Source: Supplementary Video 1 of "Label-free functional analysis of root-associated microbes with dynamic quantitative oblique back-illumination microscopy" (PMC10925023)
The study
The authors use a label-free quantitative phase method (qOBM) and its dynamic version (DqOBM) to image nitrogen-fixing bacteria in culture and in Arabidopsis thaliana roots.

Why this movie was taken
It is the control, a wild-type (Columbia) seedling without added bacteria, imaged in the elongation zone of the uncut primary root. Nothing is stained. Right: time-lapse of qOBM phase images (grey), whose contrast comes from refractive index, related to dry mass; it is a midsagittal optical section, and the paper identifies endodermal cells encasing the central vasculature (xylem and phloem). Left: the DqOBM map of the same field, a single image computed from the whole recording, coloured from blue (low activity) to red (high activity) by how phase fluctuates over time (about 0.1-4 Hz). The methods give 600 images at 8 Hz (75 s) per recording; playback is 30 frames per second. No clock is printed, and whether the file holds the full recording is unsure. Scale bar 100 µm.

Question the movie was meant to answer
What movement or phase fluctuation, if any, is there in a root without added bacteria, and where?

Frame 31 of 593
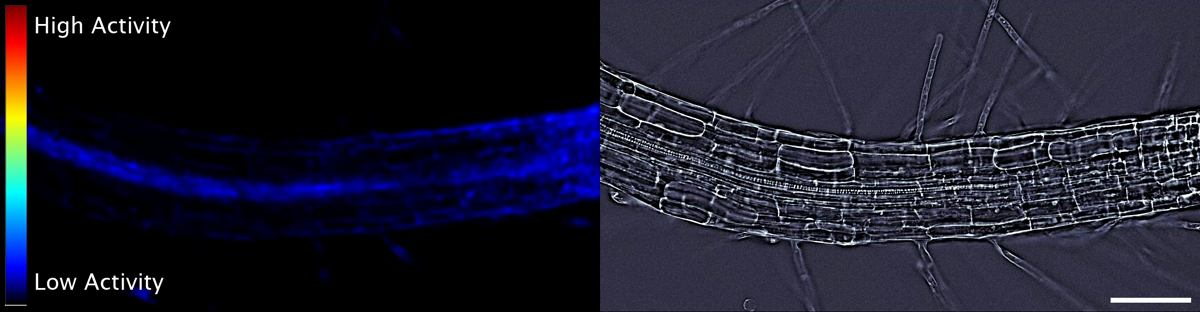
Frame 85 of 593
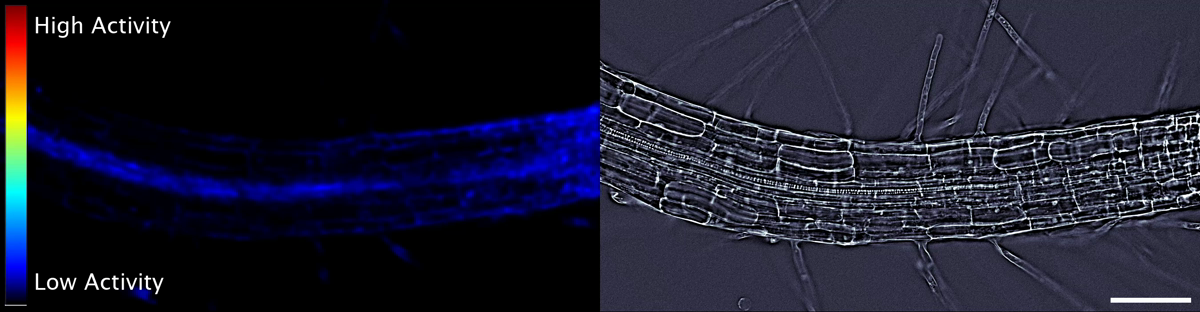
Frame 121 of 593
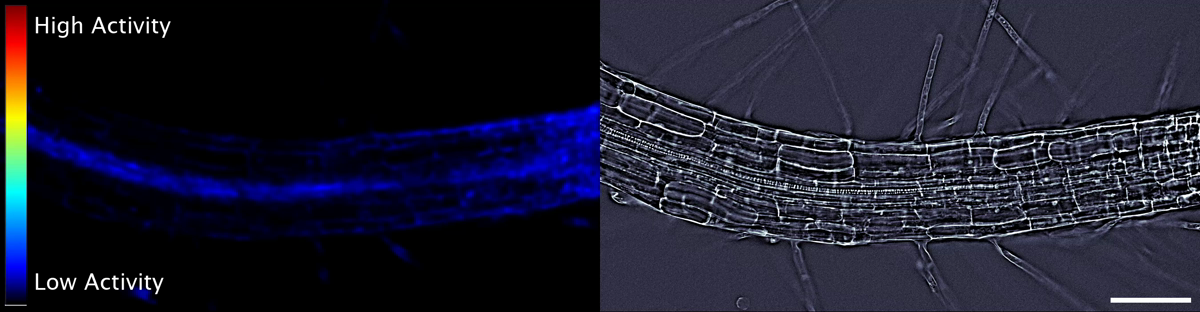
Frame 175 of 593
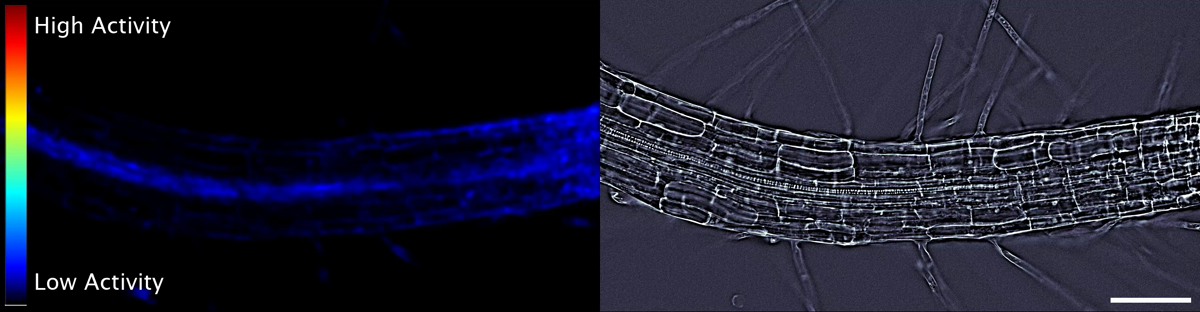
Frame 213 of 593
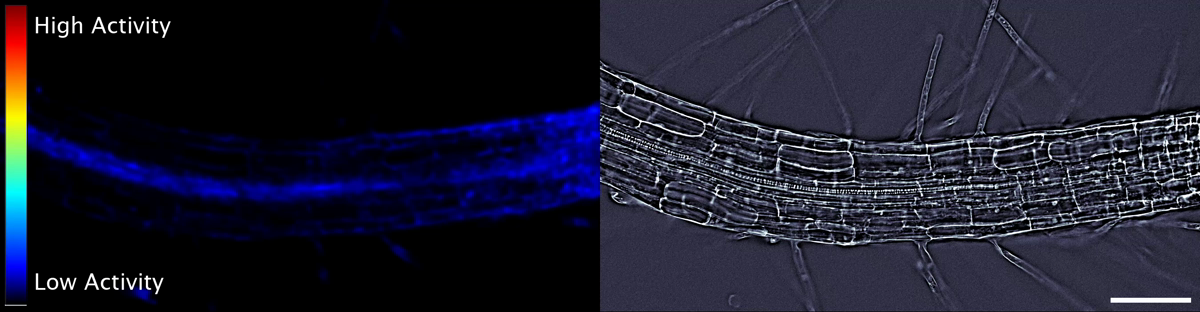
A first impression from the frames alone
Fast, two-way granule traffic in the strand of an uninoculated root. Frames: small granules run lengthwise in both directions, typically at 1-4 µm/s, with one near 6 µm/s around frames 31-85 (if 8 Hz) and one late run of about 50 µm, while walls and xylem bands stay in register. Around frame 121 two move in opposite directions within nearly the same file. Known: sap flow through one conduit would carry everything one way, while actin-myosin transport can run both ways in one cell. Inference: the control's strongest mapped signal is probably organelle transport in living stele cells (companion cells, procambium or pericycle). Label-free views of such traffic deep in an intact root are uncommon, and these particles could be mistaken for motile bacteria in inoculated roots.

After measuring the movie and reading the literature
Two-way granule traffic in a root's vascular strand
In one living root without added bacteria, tiny grains run both ways along narrow rows beside the water-conducting xylem at about 3-6 micrometres per second, which fits cargo carried inside living cells better than one-way sap flow, although on the xylem row itself most runs go one way and no test of the cause was made.

No drug, fixed root or marker was available, so the cause of the movement is untested; this is one root.

A root without bacteria should be a quiet control, yet its strand glows faintly in the activity map. The authors ascribe this to water, minerals and nutrients and offer this movie as a view of vascular flow. I asked what moves.

I straightened the root and plotted position against time along narrow rows. Strand rows carry slanting lines that cross, bend and turn back by eye; a cortex row is blank. Drift is 0.3 px and the frozen ending was dropped. Across six strand rows, 208 straight segments of at least 3 µm/s beat the scrambled data, 102 one way and 106 the other, against 0 in cortex. These are segments, not grains.

A stricter repeat followed the xylem and merged segments lying on one line. Beside the xylem, 58 runs remain, 34 toward the younger end and 24 toward the older, with both directions in 3 of 3 rows; three cortex rows have none. That supports the first reader. The same test also cut against the simple story: on the xylem band 10 of 12 and 9 of 11 runs go shootward, as sap would, and one neighbouring row is 13 of 17 rootward. The near-equal spectral power I first took as support is no proof, since cortex flicker is equally symmetric.

The reader's examples mostly hold: 49 µm at 6.0 µm/s, and a late run of 62 µm at 3.1 µm/s. Around frame 121 the rightward grain is secure, but the leftward one did not beat random windows.

Beside the xylem, cargo moving inside living cells is the best reading: plant organelles reach these speeds, phloem flow is near 100 µm/s, and one-way flow does not give both directions in every row. On the band, grains drifting in sap are less likely than cargo but not excluded. Overlapping cells could also share a row at 1.25 µm per pixel. Which cells these are is unknown; maturing xylem deserves a place on the list, since lengthwise carriage of cellulose-synthase organelles along actin is described in a review.

Two-way organelle traffic is familiar from root hairs. What is left as new is seeing it unlabelled in an intact strand and questioning the published flow reading. Fig 6 and Fig S5 give place and low activity, not direction. No other movie shows a strand. Latrunculin B or fixation, with Golgi and xylem markers, would decide.

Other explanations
1. Sap flow (authors' reading). For: on the xylem band 10/12 and 9/11 merged runs go shootward, and one flanking row is 13/17 rootward, as xylem and phloem would. Against: both directions in 3 of 3 flanking rows, reversals by eye, speeds far below the about 100 µm/s cited for Arabidopsis phloem, and a one-way bias also arises in a streaming cell cut at one side. As source of the visible grains: about 0.04 beside the xylem, about 0.25 on the band. Particle-free flow would be invisible and is not excluded.
2. Motile endophytic bacteria. No stain or plating for this root. Against: steady runs confined to narrow rows, slower than usual swimming (established knowledge). About 0.05.
3. Drift, vibration, compression or chance linking. Against: drift 0.3 px, cortex 0 runs in 3 of 3 rows, scrambles nearly empty. About 0.02.
4. Bulk cytoplasmic streaming rather than grains pulled singly: a version of the best explanation; not separated here.

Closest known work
Nearest opened: PMC3953408 (opened): turnaround, two-way mitochondria on actin in Arabidopsis root hairs; same kind of motion, other cell, labelled. PMC13012880 (opened): labelled Golgi, mitochondria and peroxisomes tracked in leaf epidermis and mesophyll and root epidermis; speeds overlap, no stele in passages read. PMC7020502 (opened), review citing Wightman & Turner 2008 (not opened): cellulose-synthase organelles carried lengthwise along actin cables at secondary-wall-forming cells; likely the nearest in tissue. PMC10925023 (opened by keyword): same movie, read as flow. PMC5972647 (opened): myosin XI mutants alter stele cells and PIN1. PMC4340910 (opened): leaf phloem, flow about 100 µm/s. PMC10239806 (opened): review of label-free interferometry in plants. PMC2424051 (opened): organelle marker line, root epidermis and cortex. PMC4591342 (abstract only): MyoB compartment about 3 µm/s. Left as new: unlabelled grain runs with direction measured in the strand of one intact root, and doubt on a published flow reading.

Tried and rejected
First detector script returned nothing. A 4-column null was contaminated by real slow tracks. Equal spectral power as an independent proof of two-way motion: rejected after cortex gave the same symmetry. 'The xylem is quieter than its neighbours': rejected, the band carries runs and similar activity. An age gradient: kept only as suggestive. Traffic decline in time: strand fluctuation 3.58 to 3.35, and run counts fell in some rows (39 to 12, 22 to 12) but not others (26 to 26); not claimed. Root hairs as control: uninformative.

